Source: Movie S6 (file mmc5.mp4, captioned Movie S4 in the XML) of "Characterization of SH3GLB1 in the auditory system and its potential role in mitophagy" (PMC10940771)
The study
The authors inject antisense morpholinos against sh3glb1a into one-cell zebrafish embryos, one blocking translation (ATG-MO) and one blocking splicing (E4I4-MO), and compare them with controls to test what the gene does in the auditory system, blood vessels, circulation and muscle.

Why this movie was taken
It is one of a set of tail movies (control, E4I4-MO, ATG-MO) used to look at circulation in the caudal vein. It appears to be a single bright-field view of the trunk and tail of one live fish injected with ATG-MO, with no fluorescent marker visible. Dark patches are natural pigment. The fish's age, the frame interval and the scale are not given for this movie.

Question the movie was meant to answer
What is the circulation in the caudal vein like in this fish?

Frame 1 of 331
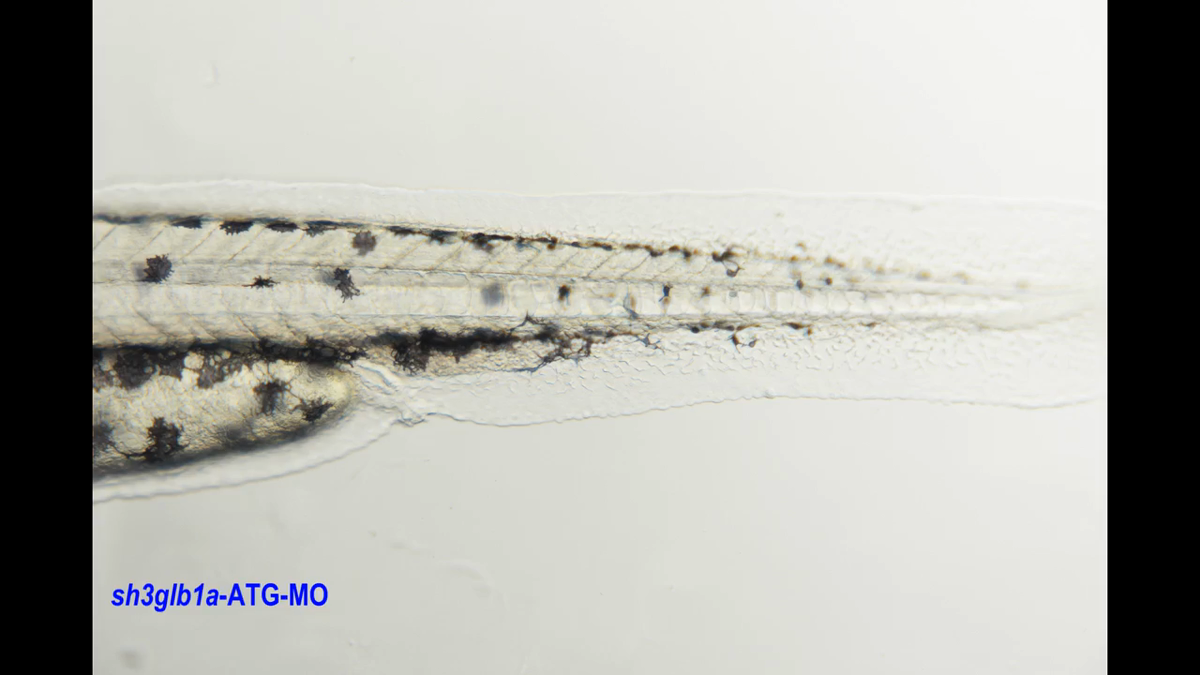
This is the trunk and tail of a live zebrafish, probably about two days old judging by its pigment and the still-full yolk extension. Its blood circuit normally runs tailward in the dorsal aorta, just beneath the notochord, turns near the tail tip, and returns headward through the caudal vein below it. The heart drives this flow, and red cells passing through the transparent tissue make it visible without a label. Around the caudal vein lies a venous plexus that, in normal embryos, also houses blood-forming cells.

The morpholino is meant to block translation of sh3glb1a. In other systems, SH3GLB1 (Bif-1) bends membranes and supports autophagy and mitochondrial turnover, so the test is whether its loss disturbs the heart, vessels or blood enough to alter caudal flow.

The fish has built a straight axis: the notochord is continuous, oblique boundaries separate the muscle segments, and the yolk extension ends at the cloaca. Melanophores have spread along the dorsal, lateral and ventral stripes, and the ventral ones partly hide the vessels. No obvious blood pool or gross swelling appears in the tail, but one still image cannot show whether red cells are moving, so circulation remains undetermined.

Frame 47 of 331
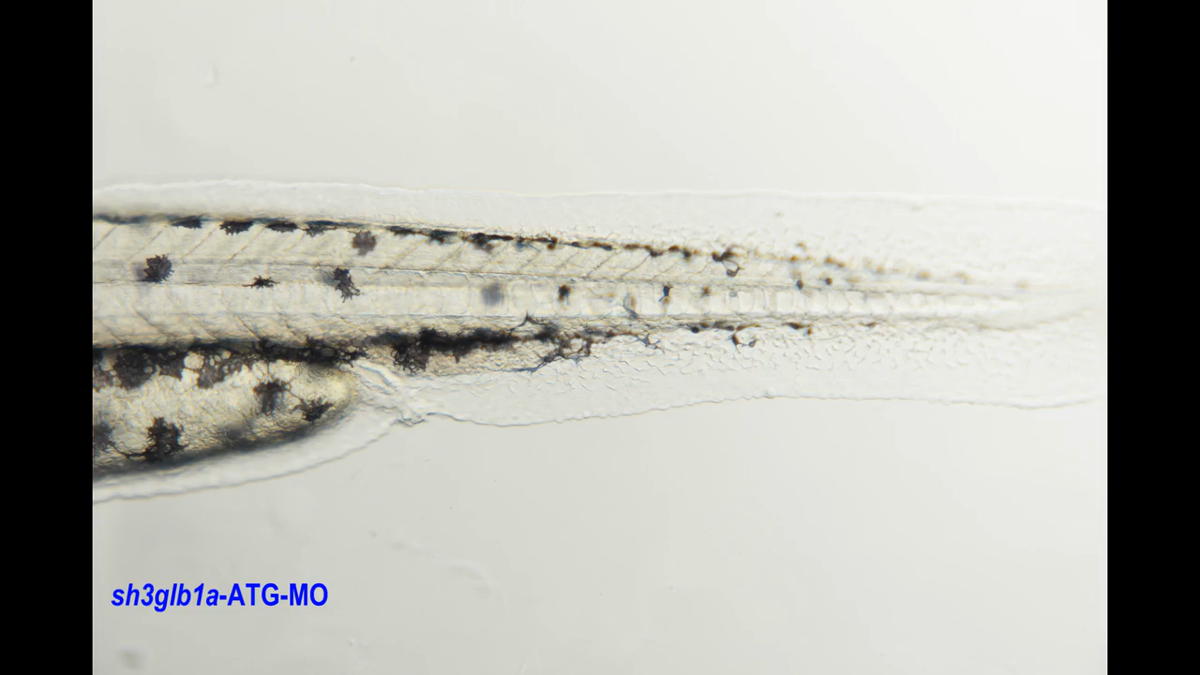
No red cells are moving through the tail in this interval: neither the strip beneath the notochord, where the dorsal aorta runs, nor the tissue around the caudal vein behind the cloaca changes its grain. In the control-morpholino tail recorded in the same bright-field way, red cells rearrange the aorta and the caudal vein in almost every new camera image, so moving cells can be seen in this kind of recording and their absence here is informative. The stillness therefore points to absent or nearly absent red-cell flow, rather than to flow too fine to resolve.

Two limits remain. Ventral melanophores hide part of the vein, and plasma without cells would flow unseen. Weak heart output, few circulating red cells or closed vessels could each produce this picture. The muscle segments keep their positions, probably because the fish is anaesthetised or mounted, and the melanophores keep their outlines, as expected over a short recording.

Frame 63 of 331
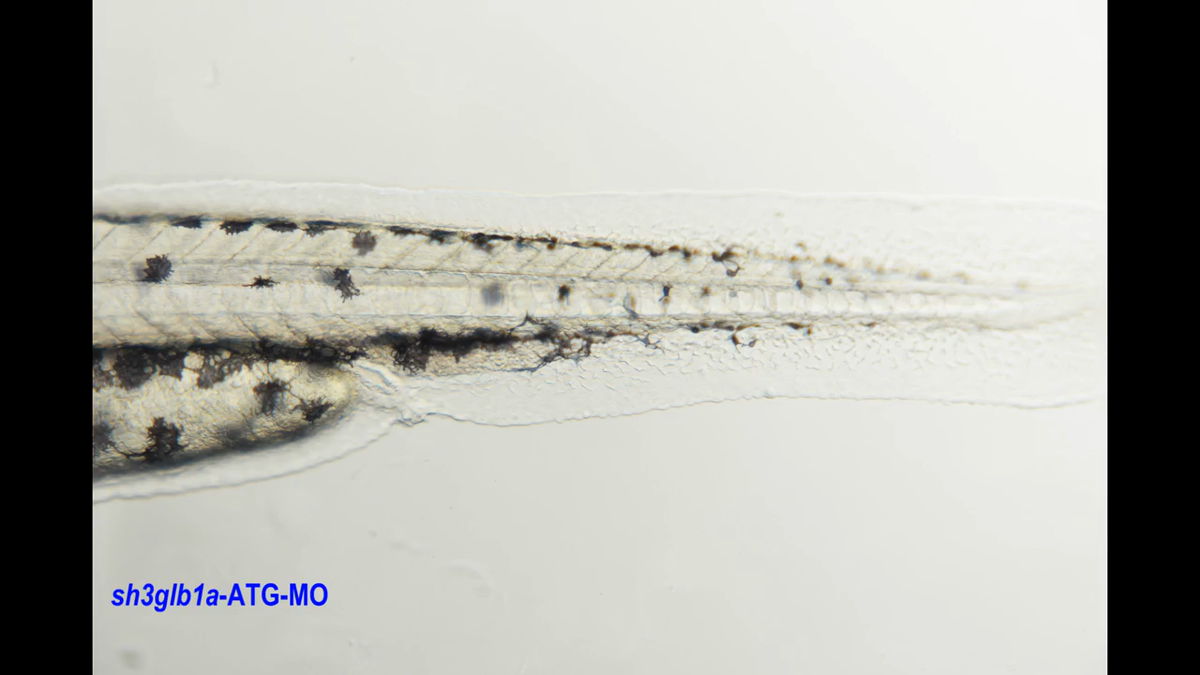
The tail's circulation remains at a standstill across this shorter gap. Just behind the cloaca, below the ventral melanophores, the grainy tissue where the caudal vein and its plexus should lie keeps its texture. Because that grain does not travel, it is not a stream of blood; it could be red cells stranded in the plexus, blood-forming cells lodged there, or vessel wall and surrounding tissue, and bright field cannot separate these.

A steady stream would not look this constant. In the control tail, the red cells in the aorta form a new pattern even over a gap this short, as the flow surges and slows. The strip beneath the notochord here shows no such change, so the arterial supply appears as still as the venous return. That makes a block confined to the caudal vein less likely to be the whole story, although the heart is out of view.

The gut end at the cloaca also holds its shape, and the muscle segments stay at rest.

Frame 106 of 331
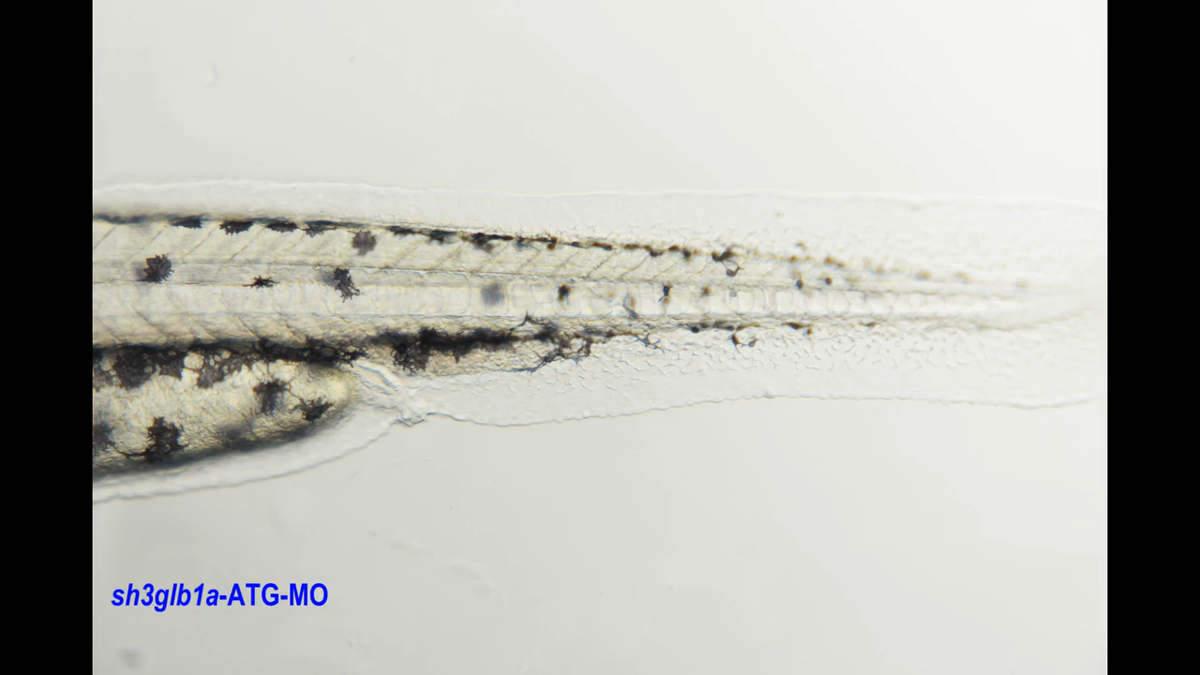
The tail still shows no blood cells arriving, leaving or collecting. The grain around the caudal vein also does not rock back and forth, as cells in an open vessel often do when a weak heart pushes them without carrying them onward. Little or no pulse therefore seems to reach these cells, or there are few cells free to move.

The vein's surroundings neither swell nor visibly darken, so the interval gives no sign of bleeding or of red cells building up behind a blockage. That fits a circuit with no inflow: where little blood enters, little can accumulate.

The muscle segments and the gut end at the cloaca stay at rest, and the melanophores hold their pigment in place. Stillness of the body wall alone says little about the heartbeat, because a weak pulse may not displace tissue this far from the heart.

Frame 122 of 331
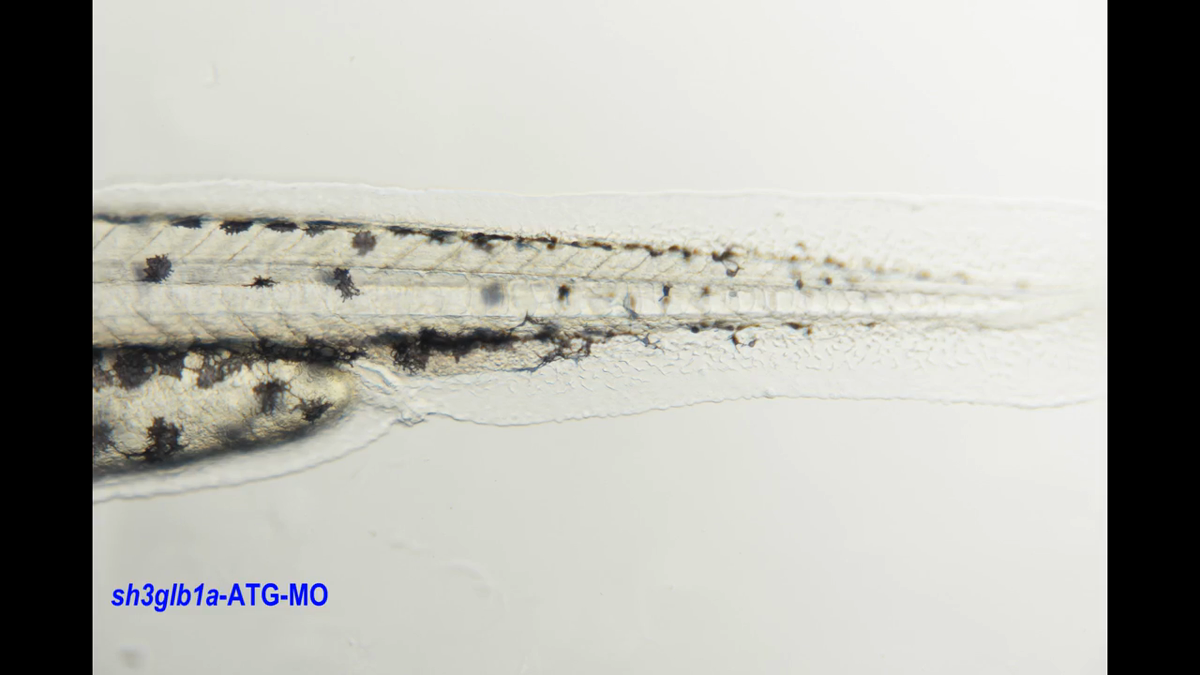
The standstill extends beyond the caudal vein. The strip between notochord and yolk extension, where the aorta and the vein carrying caudal blood headward should run, shows no travelling cell, and nothing moves along the muscle-segment boundaries, where intersegmental vessels climb toward the back. In the control tail, several intersegmental vessels carry visible red cells. The missing movement at all these levels suggests that the whole tail circuit is without red-cell flow, although ventral melanophores cover much of the venous route in the trunk.

The muscle segments keep crisp boundaries, and the notochord and fins stay clear, with no clouding that would suggest dying tissue. That healthy look does not argue for good circulation: zebrafish embryos can survive several days without it [PMC7554775], because enough oxygen is thought to diffuse in through the skin. A tail without circulation can therefore still look sound.

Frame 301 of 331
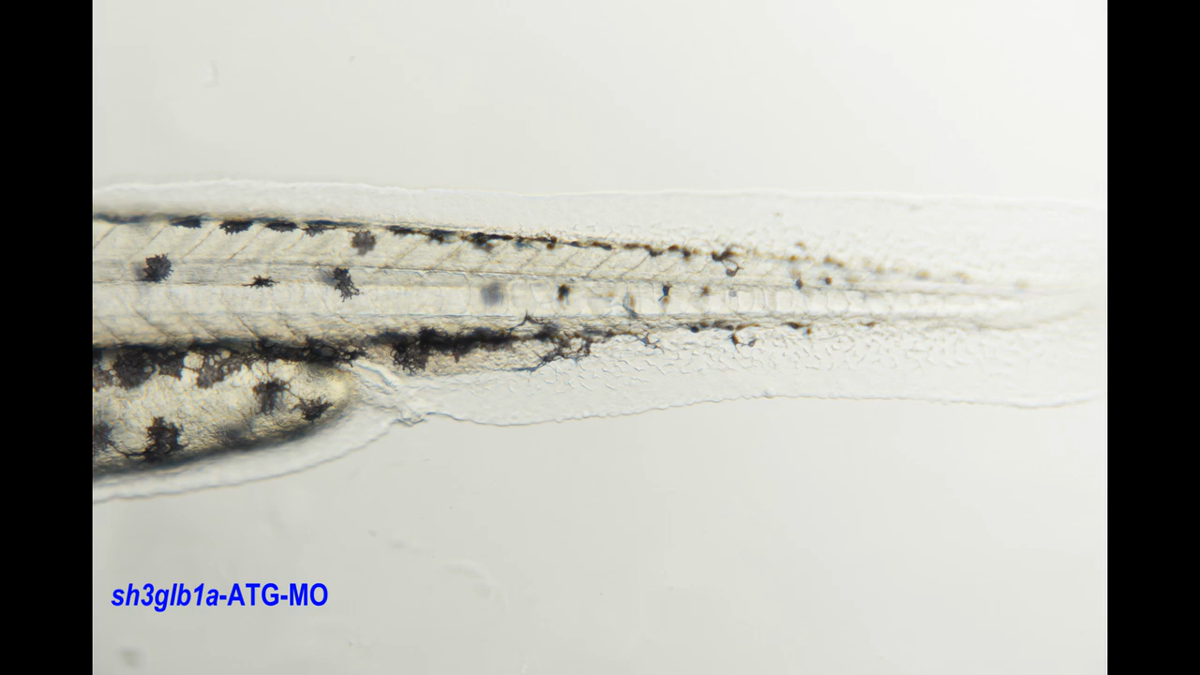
The tail stays without visible blood movement across the longest gap, more than half of the movie. Even slow events had time to show here, yet no cell creeps through the uncovered tissue around the caudal vein or beneath the notochord. In the control plexus, single cells that pause and then move on can be followed over gaps of this order, so a lingering trickle in the uncovered plexus should have been noticed.

This interval also argues most firmly against blood leaking into the tail or red cells steadily collecting in the plexus, since the tissue behind the cloaca keeps its outline and does not visibly darken. The stillness in both artery and vein best fits a problem upstream of the tail, such as a heart that fails to drive blood, or too few red cells in circulation. The tail alone cannot choose between them. The muscle segments and gut end remain at rest, so body movement is not masking a shift of blood.

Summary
In a zebrafish tail, the heart drives blood tailward through the dorsal aorta and headward through the caudal vein, and moving red cells normally reveal this circuit without a label. In this fish, labelled as injected with the sh3glb1a translation-blocking morpholino, no red-cell movement could be found in the aorta strip, the caudal vein region or the muscle-segment boundaries at any time in the 331 frames. In the matching control-morpholino tail, red cells stream through the aorta, the caudal vein and its plexus, and several intersegmental vessels. The morphant tail neither swelled nor visibly darkened by frame 301, so there was no sign of bleeding or red-cell build-up. The frame interval is unknown, so these times cannot be given in seconds.

The rest of the tail looked sound: the axis was straight, the notochord continuous, the muscle segments distinct and the fins clear. The muscles and gut end stayed at rest, and the melanophores held their pigment in place. Zebrafish embryos can survive several days without circulation [PMC7554775], so sound tissue does not prove good circulation.

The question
Circulation in the caudal vein of this fish is effectively absent: no red cell travels, creeps or rocks in the visible vessel region during the recording. The control tail shows that such movement is plain in this kind of recording, so the stillness is not simply a limit of resolution. Plasma flow without cells, and flow hidden under the ventral melanophores, cannot be excluded.

The stillness of aorta and vein together points upstream of the tail. In the companion recording of the head and heart of an ATG-morpholino fish, possibly a different animal, the heart still moves, but the space around it is greatly swollen and reddish blood lies in the trunk vessels without visible flow. That fits a heart that contracts without driving blood, with red cells present but stranded. The tail of a splice-blocking morphant also shows no moving blood, which makes a fault of one morpholino less likely. Still, each recording shows one fish, and without rescue the gene's role is not proven by these movies.

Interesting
First, the grainy tissue below the notochord tapers out about a third of the way from the cloaca to the tail tip, whereas the control's perfused vein and plexus run much farther along the tail. The plexus may be small, collapsed or empty. In other work, blood flow shapes this plexus [PMC8564058, PMC6026200], so poor flow could be the cause of a small plexus as well as its result. Imaging kdrl and gata1 reporters in stage-matched controls and morphants, with mRNA rescue, would separate these.

Second, the ventral fin fold has a pebbled texture near the body. The control has similar small bodies in both fin folds, so this is probably normal fin mesenchyme, which migrates into the fold at larval stages [PMC5805328], rather than skin under stress. A fin mesenchyme reporter would confirm it.

Third, melanophores are broad in the trunk but mostly small toward the tail tip, while the control keeps large, branched ones far along its ventral stripe and has fewer on the flank. Both morphants have more flank pigment than the control. This could reflect delayed development, individual variation or, less likely, an effect on pigment organelles; counts in stage-matched fish would test it.

